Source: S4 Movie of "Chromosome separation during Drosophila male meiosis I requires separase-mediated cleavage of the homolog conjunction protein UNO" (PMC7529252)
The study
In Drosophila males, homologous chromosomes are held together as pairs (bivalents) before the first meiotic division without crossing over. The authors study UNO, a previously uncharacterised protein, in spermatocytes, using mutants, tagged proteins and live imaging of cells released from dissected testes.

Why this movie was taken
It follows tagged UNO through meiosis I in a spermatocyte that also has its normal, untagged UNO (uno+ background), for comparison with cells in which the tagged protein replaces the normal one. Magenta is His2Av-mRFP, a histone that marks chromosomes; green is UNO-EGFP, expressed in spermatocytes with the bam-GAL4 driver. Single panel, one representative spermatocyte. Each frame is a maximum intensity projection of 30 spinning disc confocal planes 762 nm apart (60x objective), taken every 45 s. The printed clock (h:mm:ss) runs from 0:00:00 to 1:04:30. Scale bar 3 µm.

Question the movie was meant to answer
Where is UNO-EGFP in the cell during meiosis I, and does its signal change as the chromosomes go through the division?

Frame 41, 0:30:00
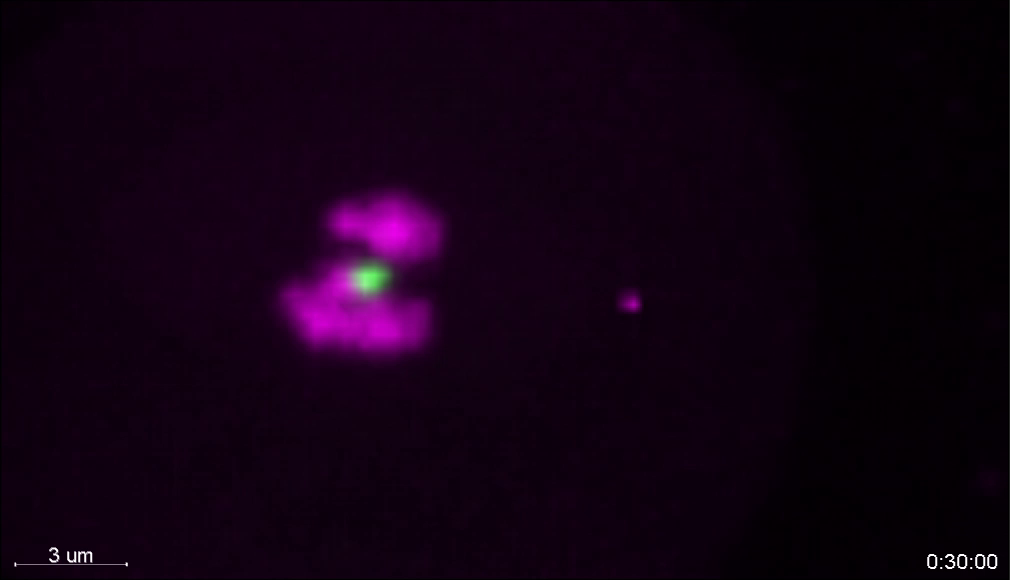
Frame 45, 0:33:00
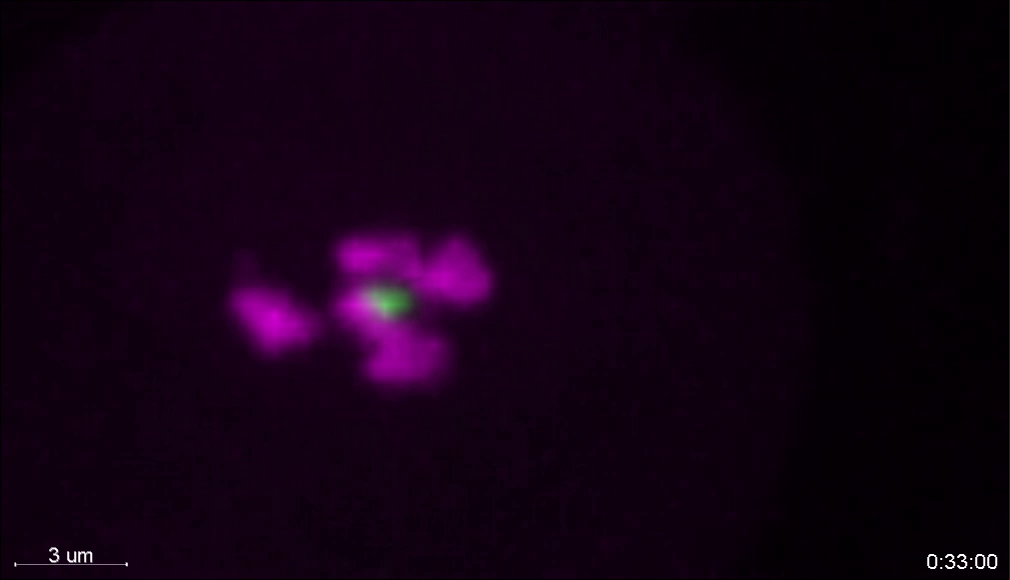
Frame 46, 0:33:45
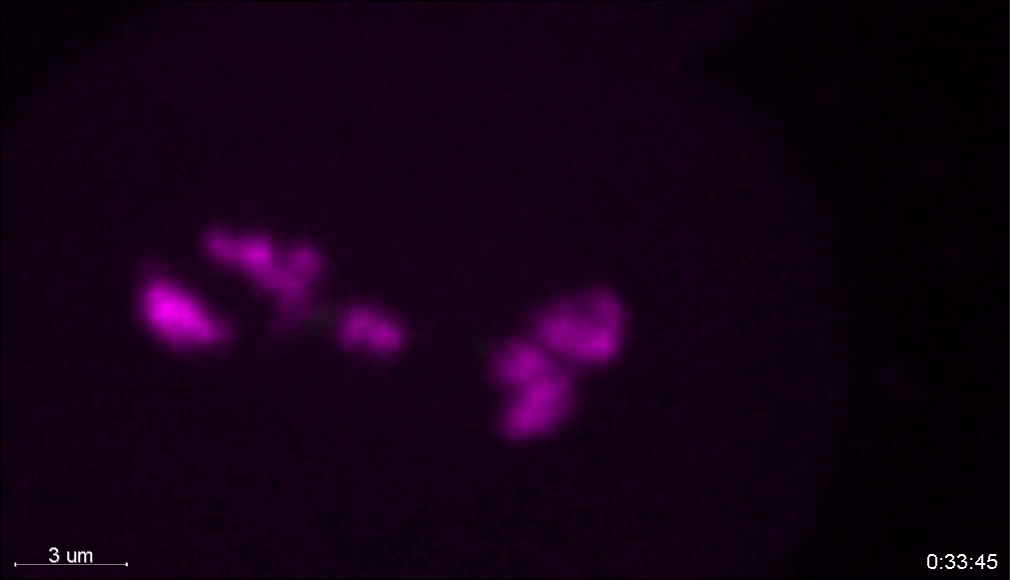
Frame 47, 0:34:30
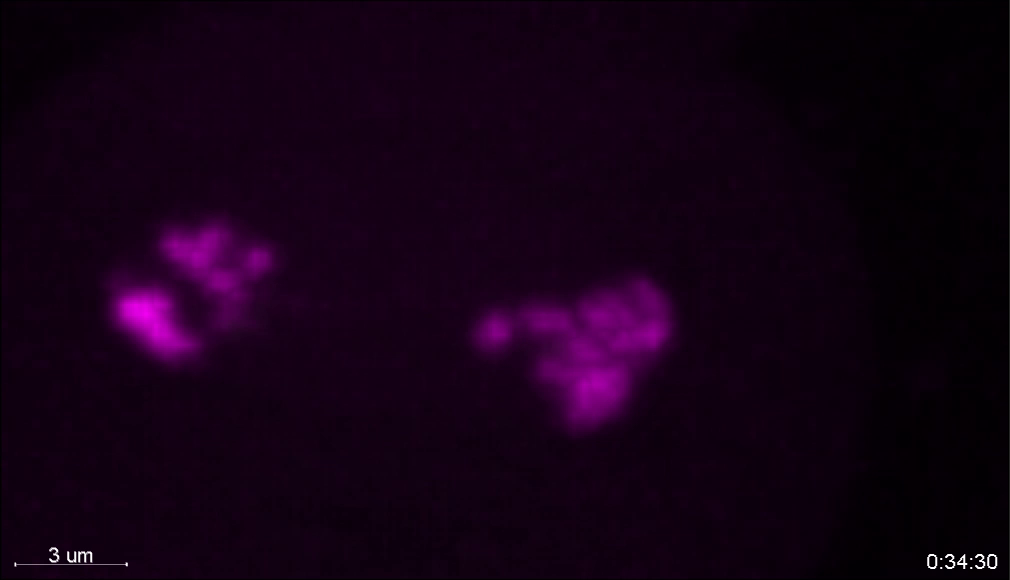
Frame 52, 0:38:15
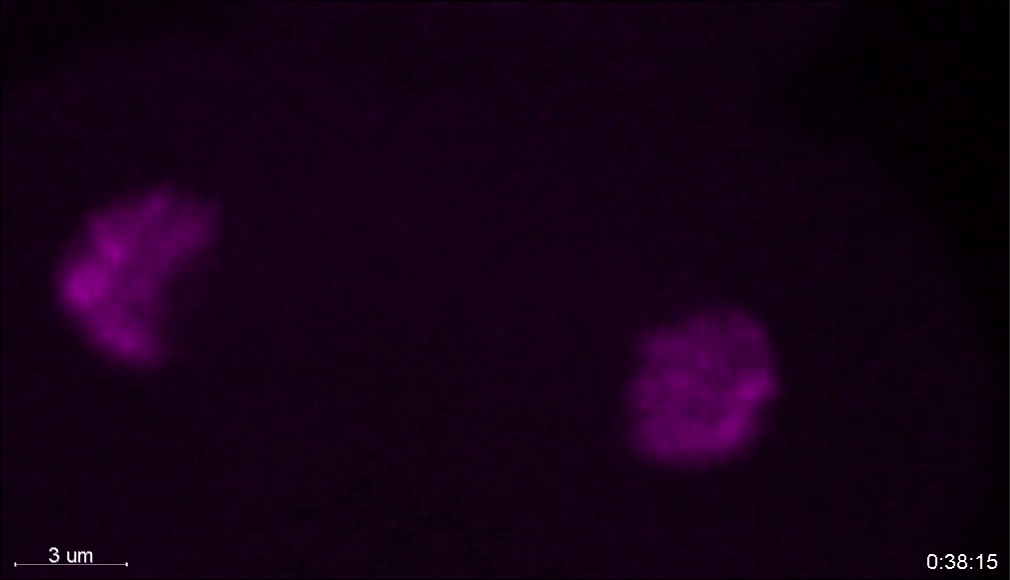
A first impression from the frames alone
The rod lying toward one pole appears to be dragged to the opposite set, with an UNO remnant ahead of it. Frames: at 0:33:00 the rod lies on one side of UNO. At 0:33:45 a histone mass sits within about 1 µm of the rod's earlier place while the autosomes have moved much farther. One faint UNO remnant is behind this mass, and the other is ahead of it, next to the set it later joins. At 0:34:30 it trails from that set as a thin arm with an end bead. Established knowledge: X rDNA lies close to the X centromere. Inference: the rod may be the passive X arm, with rDNA and kinetochore on the far side of UNO. The 'lagging chromosome' would then be a long arm trailing an already moving, poorly visible centromere end. The side on which the rod lay in metaphase would therefore not reveal its pole, which revises the earlier notes.

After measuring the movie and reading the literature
Late sex chromosome may trail its leading centromere
In the one centromere-labelled cell examined, a chromosome mass left in the middle as X and Y separate trails well behind its own centromere; the main movie's cell looks similar, but its centromeres were not labelled.

The decisive test, a centromere and X/Y label in this cell, cannot be run on this movie. What follows is one cell's pixels plus one centromere-labelled cell from the same paper.

In fly spermatocytes X and Y are held at their rDNA by a mass containing UNO and MNM, and they part slightly after the autosomes. The first reader proposed that the chromatin left in the middle at anaphase is an arm trailing a centromere end that histone label barely shows.

The observation holds. In frame 45 the bright rod lies 0.7 µm left of UNO. In frame 46 a compact mass sits 0.7 µm from the rod's old place, while outer autosomes have moved about 3-4.5 µm. Two green spots are real, with green of 8-12 on dim chromatin against under 1 at six of six bright control positions. The stronger lies behind the mass; the weaker is 3 µm ahead. In frame 47 a beaded arm trails from the right set.

S5 Movie supplies the nearest test. In its 1 cell the lower XY centromere leads the mass by 2.3-3.9 µm in 8 of 8 frames, and in frames 23-27 a faint MNM spot lies 0.8-1.1 µm behind that centromere. The mass follows but has not arrived when the movie ends. S7C Fig prints this same cell. The text reports the delay and dot splitting.

Several results go against the full reading. In S5 the mass starts on its destination side, so the wrong-side start is 0 of 1 elsewhere. Faint green is ahead there before the main dot fades, so it may not be a split product. S2 shows the pattern on one side only, and the S3 thread is unassigned. The rod's peak brightness falls from 194 to 145 across the critical step, and the left set has an unexplained lobe.

That step is also poorly timed: pictures repeat under an advancing clock, and S7A Fig appears to show the same cell at a stage missing from the movie. There the bright mass is central, a dim piece is by the left set, and faint UNO is on the destination side, which favours the rod being the mass.

I put the trailing-arm reading at 0.7 for this cell, rod identity at 0.65 and X at 0.55. Cause and pulling mechanism are untested. A chromosome arm trailing its centromere is ordinary (established knowledge) and is already displayed in the paper for one cell. Fig 2F, with centromeres in a control, was not opened. What remains is a caution from one cell: the bright body's metaphase side may not tell its pole.

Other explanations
(1) Rod went left and the mass is its partner, 0.25. For: extra left lobe (292,284) with a dim tail toward the left remnant, strongest UNO remnant on the left, drop in peak brightness. Against: partner was dim from prometaphase; bright mass stays central in S7A Fig. (2) Mass is a slow autosomal piece, 0.05-0.1. Against: both sets appear to hold the large autosomes, and green lies over the mass. (3) Leading UNO spot is noise or bleed-through: rejected. (4) Leading spot is an autosomal or pre-existing satellite dot, 0.25: supported by early faint green in S5. (5) Wrong-side start is projection geometry, 0.4: offset only 0.7 µm. (6) Kinetochore inside the mass (true lag), 0.15: not so in the 1 S5 cell, untested here.

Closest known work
Nearest: PMC7529252 (source, opened), which shows the lag, the splitting dot and, in S7C/S5, the centromere ahead of the mass. Left as new: only the wrong-side start of the rod, in 1 cell, untested and not seen in S5. Others opened in passages: PMC6538143 (MNM dot at rDNA; chrXY separates with slight delay); PMC4847790 (suggests XY separates last because of high MNM/SNM; stretched XY bridges after separase depletion); PMC9767379 (conjunction proteins vanish at anaphase I); PMC9359577 (centromeres driven away from conjunction spots in prophase); PMC5957430 (kinetochore tracking, wild type); PMC7529219 (commentary). None of the passages read describes this arm geometry.

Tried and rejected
Bleed-through as source of the remnants: rejected. Integrated histone brightness to assign the rod: inconclusive. Frames 45-46 as a plain 45 s step: rejected. S5 frames 12-14 'ahead' green peaks: discarded as likely labelled centromeres. S5 frame 22: mass still merged, excluded from the distance range. S5 frames 28-30 leading spot: not resolved, not counted. S3 thread as XY: unassigned.

